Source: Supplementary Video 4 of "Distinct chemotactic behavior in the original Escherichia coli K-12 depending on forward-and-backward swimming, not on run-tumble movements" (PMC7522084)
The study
The authors compare swimming, flagellar filament shape and motor behaviour in two Escherichia coli K-12 strains: ATCC10798, one of the original K-12 clones, and W3110, a K-12 derivative used as the wild type for chemotaxis.

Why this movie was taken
It is the ATCC10798 part of the real-time imaging of filament structure and motion; W3110 was filmed separately. Cells were labelled with biotin-NHS-ester and then Cy3-streptavidin, so the white signal in this single greyscale panel is Cy3. Cells were stuck to a coverslip treated with poly-L-lysine and BSA, with filaments able to rotate freely, at room temperature. Imaging is by total internal reflection fluorescence microscopy (TIRFM), which lights only a thin layer next to the glass, so labelled parts appear when they enter that layer. Images were recorded every 2.5 ms with an EMCCD camera; the printed clock runs from 0.00 to 1.02, taken to be seconds. Scale bar 4 µm.

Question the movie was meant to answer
What form does the flagellar filament of an attached ATCC10798 cell have, how does it move as it rotates, and does either change over time?

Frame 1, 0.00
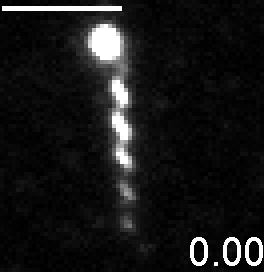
An *E. coli* cell carries several flagella, each a rotary motor in the envelope, driven by inward proton flow, with a flexible hook and a long helical filament of flagellin (FliC). In well-studied strains, counterclockwise rotation drives a left-handed "normal" helix with a pitch of a little over 2 µm. A switch to clockwise, triggered when phosphorylated CheY binds the motor, can force subunits to repack into right-handed semicoiled or curly shapes, which helps the cell tumble. With ATCC10798 held on the glass, its motor can turn the filament without moving the body, so the movie tests which helix it has and whether that helix changes.

Here the heavily labelled body saturates the Cy3 signal, and one filament, or a bundle too tight to resolve, extends straight away from it for nearly 6 µm. The filament is helical: only the side of each turn nearest the glass is lit, giving parallel slanted segments about 1.1 µm apart. That spacing is half that of the normal form (2.2–2.3 µm in the study's companion movies) and fits curly or semicoiled (about 1.1 and 1.2 µm there); the small width and slant favour curly. The segments lean the same way as the right-handed filaments in those movies and opposite to the left-handed normal ones, so this helix is probably right-handed, provided the images share one orientation. The outer turns are dimmer, probably because the filament tilts away from the glass. One frame cannot show rotation.

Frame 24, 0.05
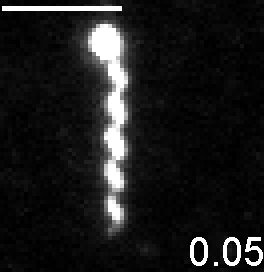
The motor turns the filament quickly and steadily, and the helical wave runs toward the body. At 2.5 ms resolution the lit near-glass segments slide bodyward by about a fifth of a pitch at each step. Each new turn first appears as a small spot at the tip, while the turn beside the body shrinks and vanishes. That makes about four and a half turns in just under 0.06 s, or nearly 80 turns per second. A rotating helix produces this without changing length, because each subunit only circles while the helical phase travels. The body stays put, so the wave drives fluid toward it, and a free cell would be pulled filament-first. If the helix is right-handed, as its slant suggests, the motor is turning counterclockwise, the direction that pushes a cell body-first when the filament is in the left-handed normal form.

Pitch near 1.1 µm and slant both persist, so the flagellin lattice shows no repacking under this torque. The outer turns brighten, dim and brighten again, supporting tilt rather than weak labelling as the reason they were dim. The axis also leans about 5° to one side. The filament probably wobbles about its flexible hook, moving in and out of the illuminated layer.

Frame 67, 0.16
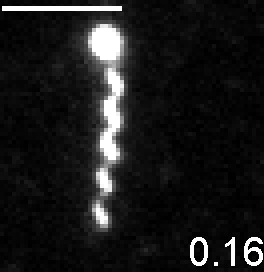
The motor keeps driving the wave toward the body, but its speed now varies and it almost stops by the end. The filament makes about five and a half turns from 0.05 to 0.155: 65–70 per second at first, under 30 per second from 0.10 to 0.125, near 65 again until 0.15, then slowing sharply at 0.16. Each change of speed is smooth over several 2.5 ms steps and the direction stays the same. Because the filament slows while lying along the glass and recovers without repacking, intermittent surface drag is probably the brake, although the motor's own torque could also fluctuate.

The lit turns keep their spacing (about 1.1 µm) and slant. The flagellin lattice therefore keeps one packing, with no front of a longer-pitch form spreading from the base.

The outer turns dim around 0.07–0.09, recover by 0.13–0.14, and by 0.16 the tip has swung nearly half a micrometre sideways. The axis stays nearly straight as it pivots near the body, probably because the hook flexes while the stiffer filament keeps its form. The swing continues to the side on which it began, as expected if the turning helix rolls along the glass. Faint links between some turns support one continuous helix.

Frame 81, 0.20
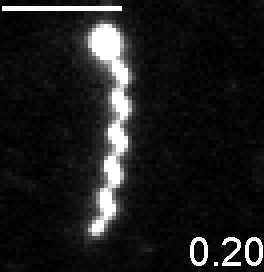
The motor now probably reverses. The bodyward wave slows to a stop by about 0.17, and the filament then turns the other way: from 0.175 to 0.19 the lit turns move about half a pitch toward the tip, in steps that rise to 0.2 pitch per 2.5 ms and die away, while a new turn emerges beside the body. The filament then stops again through 0.19–0.20. For a right-handed helix this is a change from counterclockwise to clockwise, the switch that CheY-P binding favours. A half-turn alone could also be recoil of a twisted hook, so a switch is only probable here.

Most turns dim sharply during the half-turn, especially near the base, and the whole filament brightens as it stops. Probably it lifts, spins briefly and settles back on the glass, where drag holds it. The axis bows gently, fitting a flexed hook and a loaded filament. A reverse-slanted end segment probably shows more of the last turn lying near the glass. Pitch (about 1.1 µm) and slant persist, so stopping and backing up did not repack the flagellin.

A small spot about 2 µm from the body, on its other side, begins to flash and shift around it. It is probably a turn of a second filament of this cell entering the illuminated layer.

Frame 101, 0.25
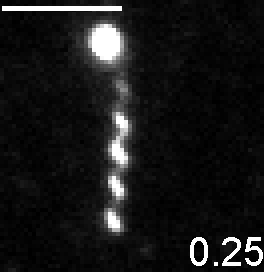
The filament holds for about 50 ms, then starts turning with the wave running toward the tip. From 0.20 to just before 0.245 its phase drifts by no more than about a tenth of a pitch, with no hidden turns at 2.5 ms resolution. It then moves off within one or two frames, shifting about a quarter pitch tipward at each step, as new turns emerge beside the body. This is the same direction as the half-turn at 0.18 and opposite to the earlier rotation, so the motor had probably switched before the hold. For a right-handed helix it now turns clockwise.

The hold is not static: the end segment shrinks and fades, the outer lit turns narrow, and the bowed axis straightens. Probably the distal filament gradually peels from the glass, then yields to the motor and to torsion stored in the hook and filament. A motor pause could look similar. At release the base turn dims sharply while the end stays bright, so the filament has tilted about its attachment. Pitch (about 1.1 µm) and slant survive, so the flagellin shows no repacking.

The spot on the other side of the body keeps flashing and sweeping around it while this filament stands still, so if it belongs to a second filament, that motor is running independently.

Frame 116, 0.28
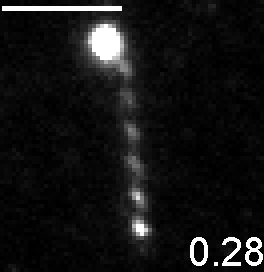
The motor now spins the filament fast in the reversed sense. The wave runs toward the tip by a little under a quarter of a pitch every 2.5 ms, with new turns emerging beside the body: about three turns in just over 30 ms, or close to 90 turns per second. Several full turns at constant speed are too many for a twisted hook simply to unwind, so the motor itself has switched. For a right-handed helix this is clockwise, and the wave would push a free cell body-first.

Meanwhile the axis pivots steadily to one side, carrying the tip almost 1 µm while the body stays fixed. This is opposite to its drift before the reversal. A helix rolling on the glass should change side when its rotation reverses, so the swing supports wall rolling, with the hook as hinge. Most turns dim, then the end brightens, so the filament has probably lifted with only its tip dipping back toward the glass. Less contact would let the motor spin faster than the 65–80 turns per second seen before, which supports surface drag as a brake.

Pitch (about 1.1 µm) and slant survive, so the flagellin keeps its packing under torque of either sense.

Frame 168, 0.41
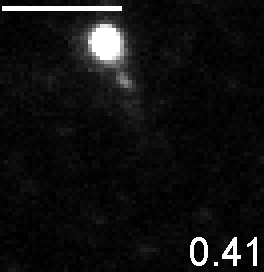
The filament swings almost completely out of the illuminated layer while its motor keeps spinning it in the reversed sense. The wave runs tipward at close to 90 turns per second until the turns fade near 0.34. After that the basal turn still flashes about once every 11–12 ms, with tipward motion that can be followed, less surely, to about 0.41. So the reversed spell lasts at least 0.1 s and probably 0.17 s.

At 0.31 the tip still glows while the other turns fade; by 0.33–0.34 the tip has dimmed too, and only a flickering trace near the body remains. This looks like the tip's last glass contact letting go and the far end lifting, leaving the filament tilted tip-up. Because TIRF lights only about 100–200 nm in typical setups, a few degrees of tilt would hide a 6 µm filament. The repeated flashes of the base argue against bleaching or a stopped motor, though the distal part is now unseen.

The axis also leans about 15° further to the same side, as rolling in the reversed sense predicts, although contact must be weak while the filament is lifted.

Pitch stays near 1.1 µm through 0.33; afterwards too few turns show to exclude a brief repacking.

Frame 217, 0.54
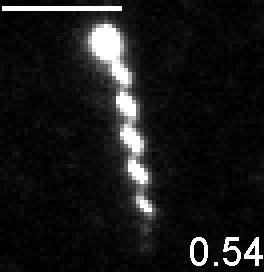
The motor switches back, and the filament settles onto the glass from its base outward. From about 0.42 the returning turns move toward the body, slowly at first (about 30 turns per second), then near 75 per second from 0.44, making some eight turns by 0.54. This is the sense in which the filament first turned, counterclockwise for a right-handed helix, probably after CheY-P left the motor. The moment of reversal falls at about 0.41–0.42, when only the basal turn is visible.

Only the base turn is clearly lit at 0.41; four turns show by 0.43, faint turns reach the tip by 0.46–0.48, and at 0.54 most of the filament glows strongly with the tip still dim. Its full length returns, ruling out breakage or bleaching as the cause of the disappearance. The returning turns keep the 1.1 µm pitch and the same slant, so two reversals have left no lasting repacking; a brief change while it was hidden cannot be excluded.

The axis swings back by about 10°. It changed side when the rotation changed sense, as rolling along the glass predicts.

The spot on the other side of the body flashes again at 0.42–0.49 and sweeps around it in the same sense as at 0.17–0.23, about 0.26 s later. A second filament circling the body would do this, and its sense has not changed.

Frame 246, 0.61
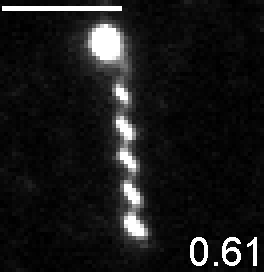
The motor keeps driving the wave toward the body at about 70 turns per second, then the filament abruptly slows at 0.60. It makes just over four turns from 0.54 to 0.60, with a brief slowing near 0.55. From 0.60 each 2.5 ms step falls from about a fifth of a pitch to a few hundredths, still bodyward, so the filament only creeps at roughly 15–20 turns per second.

The tilt reverses around the same time: the outer turns dim at 0.56 while the base glows, almost the whole filament is lit near 0.58, and by 0.61 the tip is brightest and the base turn has faded. The slow phase therefore coincides with the tip pressed to the glass and the base lifted, so drag at the tip is probably loading the motor. Slower driving by the motor itself would look the same.

The axis leans out by about 2° near the first slowing, then swings back by 7–8° while the filament turns fast, fitting rolling along the glass with some wobble at the hook. The 1.1 µm pitch and slant persist, so the flagellin keeps its packing under this changing load.

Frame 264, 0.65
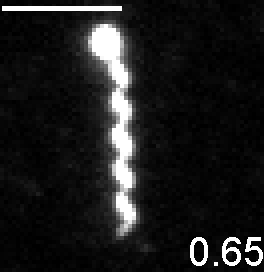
The filament creeps on toward the body, then breaks free and returns to full speed in the same sense. Until about 0.627 it advances only about half a pitch in 27 ms, near 20 turns per second; within one or two 2.5 ms steps it is then turning at about 75 per second, completing over two turns by 0.65. The wave never changes direction, so this is a slowed motor or a dragged filament being released, not a switch.

Release comes with a change of contact. The tip is bright and the base dim during the creep; as speed recovers, the base lights up, and by 0.65 the filament glows from base to tip, with links between turns and a hooked end. That supports a snag at the tip as the cause of the slow phase, though a brief loss of motor torque is possible.

The axis leans out by about 2° during the creep and then swings back 5° once fast turning resumes, in the direction that rolling along the glass predicts for this sense. Pitch (about 1.1 µm) and slant persist, so neither the load nor its release repacks the flagellin.

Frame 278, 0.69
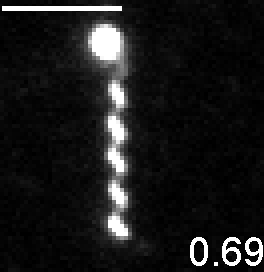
The motor turns steadily with the wave running toward the body. From 0.65 to 0.69 the lit turns advance by a little under a fifth of a pitch every 2.5 ms, about 2.4 turns in 35 ms, or just under 70 turns per second. The rate is even because contact is even: the filament glows along most of its length, with no hold like the one near 0.61.

A bodyward wave drives fluid toward the body and would pull a free cell filament-first. For a right-handed curly helix, this is counterclockwise rotation, the state expected when little CheY-P is bound to the motor.

The axis drifts only 2–3° further, in the direction rolling along the glass predicts. Pitch (about 1.1 µm) and slant persist through several turns, so sustained torque in this sense has not repacked the flagellin.

A spot on the other side of the body begins to flash again at 0.69, at the place where it appeared about 0.26 s before.

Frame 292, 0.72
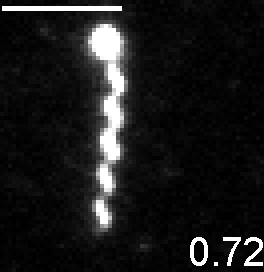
The motor keeps turning in the same sense, with the wave running bodyward at about 70 turns per second: nearly two and a half turns in 35 ms. The load has not changed enough to slow it.

The axis, almost straight at 0.69, swings another 5–6° from about 0.70, carrying the tip half a micrometre in the direction rolling along the glass predicts. Links between turns brighten near the body, so the basal filament lies closer to the glass.

The faint slanted segment about 2 µm from the body flashes about every 9 ms and shifts around the body by some 40° in 35 ms, in the same angular sense as this filament's lean. A loose fragment would not keep such timing or return to the same arc as at 0.17 and 0.42. It is probably a second filament whose turns enter the illuminated layer once per revolution; if so, its motor spins at about 115 turns per second, while the whole filament sweeps around the body roughly every 0.26 s. Its higher speed would fit less contact with the glass.

Pitch (about 1.1 µm) and slant of the main filament persist, so the flagellin has not visibly repacked through about 0.3 s of rotation in this sense.

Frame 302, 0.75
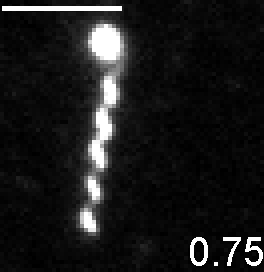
The filament's wave runs clearly toward the body. Over single 2.5 ms intervals the lit turns move bodyward by about 0.15–0.2 pitch, and over 5 ms by 0.3–0.4, which fits one rotation of 65–70 turns per second. Outward motion would need about 0.8 turn in 2.5 ms, over 300 per second, which is implausible for a loaded motor.

The ends agree: each turn first shows as a small spot at the tip and grows into a full segment, while the turn beside the body shrinks and disappears. The subunits only circle; the helical phase travels.

The axis leans another 4° the same way, as rolling along the glass predicts for this sense. Near the glass the lit strands are carried to one side as the helix turns, and friction there pushes the filament to the other. The faint second filament continues around the body in the same angular sense.

Pitch (about 1.1 µm) and slant persist after more than 0.3 s of this rotation, so the flagellin lattice appears stable under this torque.

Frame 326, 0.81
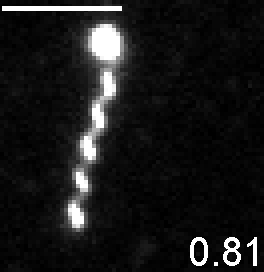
The motor continues at about 70 turns per second with the wave running toward the body: a little over four turns in 60 ms, at a nearly constant rate. Only in the last few milliseconds, near 0.81, does the step between frames begin to shrink. A constant speed through slight changes in which turns glow suggests that contact with the glass here is a steady load and not a series of snags.

The axis leans another 4–5° the same way, carrying the tip about 0.4 µm, consistent with continued rolling at the flexed hook. The base stays brightly lit while the tip flickers, so the filament probably tilts slightly tip-up as it rolls.

The faint second filament passes the upper side of the body early in this interval and then leaves the illuminated layer. Pitch (about 1.1 µm) and slant persist, so the flagellin keeps its packing.

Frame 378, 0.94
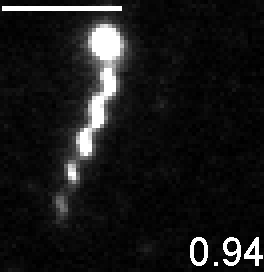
The motor slows, stops and briefly reverses. Bodyward turning becomes halting from about 0.81 (about one turn in 25 ms) and ends at 0.84. The filament then backs up about a quarter turn, holds until 0.875, and spins nearly two turns toward the tip by 0.90 at about 75 turns per second. It stops again and by 0.94 has crept only slightly bodyward. Two turns at steady speed are too many for hook recoil, and a filament freed while its motor still ran counterclockwise should go the other way. So this is probably a short clockwise spell, if the helix is right-handed.

The filament also rocks about its hook. The base glows while the tip fades at 0.83–0.85, the tip is brightest at 0.87, nearly everything dims at 0.90–0.92, and base-side contact returns by 0.94. Much of this happens while the helix is not turning, so the slow rocking is not simply locked to rotation; contact, fluid forces and hook elasticity probably combine. The reversed spell runs while the filament is lifting, when drag should be low.

The lean grows 6–7° by 0.83, stays near 20° while turning has stopped, eases by about 3–4° around the reversed spell, then returns. Rolling along the glass predicts this order.

Pitch (about 1.1 µm) and slant persist, so the flagellin shows no repacking.

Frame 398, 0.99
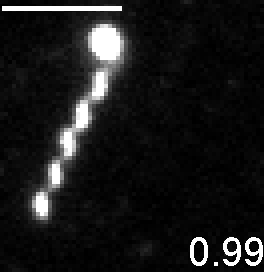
The filament stays nearly stopped for another 30 ms, then turns toward the body again. From 0.94 to 0.97 the lit turns creep bodyward by no more than about a quarter of a pitch, with no hidden turns between frames. The stop that began at 0.90 has thus lasted about 70 ms. From 0.97 the wave runs bodyward at about 70 turns per second, in the sense seen for most of the movie and opposite to the short spell at 0.88–0.90. If the helix is right-handed, the motor is counterclockwise again; it may have switched back during the stop and then been held until the filament came free.

The basal turns glow while the tip is dim, so drag or brief sticking of the near-body filament is likely, though a motor pause is possible.

On release, the tip drops to the glass, lifts and returns, while the lean grows about 5° after hardly changing during the hold. That again links the lean to rotation and favours wall rolling. Pitch (about 1.1 µm) and slant survive the stop and restart, so the flagellin stays in one packing.

The second filament begins to flash on the other side of the body near 0.98, sweeping in its usual sense.

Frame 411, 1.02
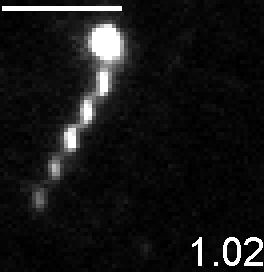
The filament stalls again as the movie ends. Bodyward turning dies away just before 1.00, and from then to 1.02 the lit turns move by less than a tenth of a pitch, with steps too small for hidden turns, so this is a real hold.

As at 0.94–0.96, the basal turns glow and link up while the tip fades. Repetition favours near-body drag, with the small slip back at the end perhaps elastic recoil, though a motor pause remains possible, and earlier stops came before a reversal as well as before a restart. The tip lifts while the phase barely moves, so this tilt is not locked to rotation. The lean grows only 2–3°, weakly supporting its link to rolling. The second filament still flashes and sweeps around the body, so its motor has probably not stopped with this one.

Over the whole second, whenever enough turns showed, this filament kept one compact helix (about 1.1 µm pitch, same slant) through turning in both senses, stopping and restarting. Such stability would suit a flagellin lattice biased toward a right-handed, curly-like state, perhaps by its FliC sequence: in *Salmonella*, single flagellin substitutions are enough to make curly filaments (PMC3605589). The movie cannot test this here.

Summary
Proton-driven motors in the *E. coli* envelope turn helical flagellin filaments through a flexible hook. Held on the glass by its body, this ATCC10798 cell rotates one well-resolved filament, nearly 6 µm long, whose near-glass turns lie about 1.1 µm apart. The wave first runs toward the body at 65–80 turns per second (0.00–0.155, with a slow spell at 0.10–0.125). It stops near 0.17, backs up half a turn, holds (0.19–0.245), then runs toward the tip at close to 90 per second. The filament lifts almost out of the illuminated layer (0.35–0.41) while still spinning in that sense, and from about 0.42 it turns bodyward again, settling back intact from its base. Bodyward rotation then continues to 0.81 at about 70 per second, apart from a slow phase at 0.60–0.627. A stop, a two-turn tipward spell (0.875–0.90), a long hold, a bodyward restart (0.97) and a final stall follow. The axis leans one way during bodyward turning and the other way during tipward turning. A second, fainter filament sweeps past on the other side of the body every 0.26–0.27 s. Pitch and slant stay the same whenever enough turns are visible.

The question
The movie answers the question well for one filament. Form: it is a compact, narrow helix with about 1.1 µm pitch, half that of the normal form and closest to curly (0.00, 0.61). Its near-glass turns slant like the right-handed filaments in the companion movies and opposite to the left-handed normal ones, so it is probably right-handed, provided the images share an orientation. Motion: it spins at 65–90 turns per second, with the wave running bodyward most of the time (counterclockwise if right-handed), tipward at about 0.245–0.41 and 0.875–0.90 (clockwise), and with real holds between. Change: rotation reverses, stops and restarts, and the filament tilts and leans, but its form does not change. Pitch and slant relative to the axis match at 0.00, 0.25, 0.61, 0.75 and 1.02, under both senses of rotation; a brief change while hidden (0.35–0.41) cannot be excluded. This is one cell.

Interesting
First, the filament keeps its helix when its motor reverses. In one companion movie a right-handed curly filament turned into the left-handed normal form after a reversal; here several reversals do nothing of the kind. The ATCC10798 flagellin lattice may be locked in a curly-like packing, perhaps by its FliC sequence. I am confident of the stability, not the cause. Sequencing *fliC*, swapping alleles with W3110 and filming at known motor directions would test it.

Second, the lean follows the sense of rotation: it drifts one way during bodyward waves, the other way at 0.25–0.41 and briefly around 0.90, and hardly moves in most holds. That is what a helix rolling on the glass should do, so the lean could report motor direction even when turns are not resolved. I am fairly sure. Filming cells locked clockwise or counterclockwise, at several distances from the glass, would test it.

Third, the second filament keeps sweeping in one sense, on schedule, while the main filament stops, reverses and recovers, and its flashes suggest about 115 turns per second. The two motors probably switch independently. I am moderately sure, because it is seen only in part of its circuit. Imaging whole cells with several resolved filaments at 2.5 ms would test it.

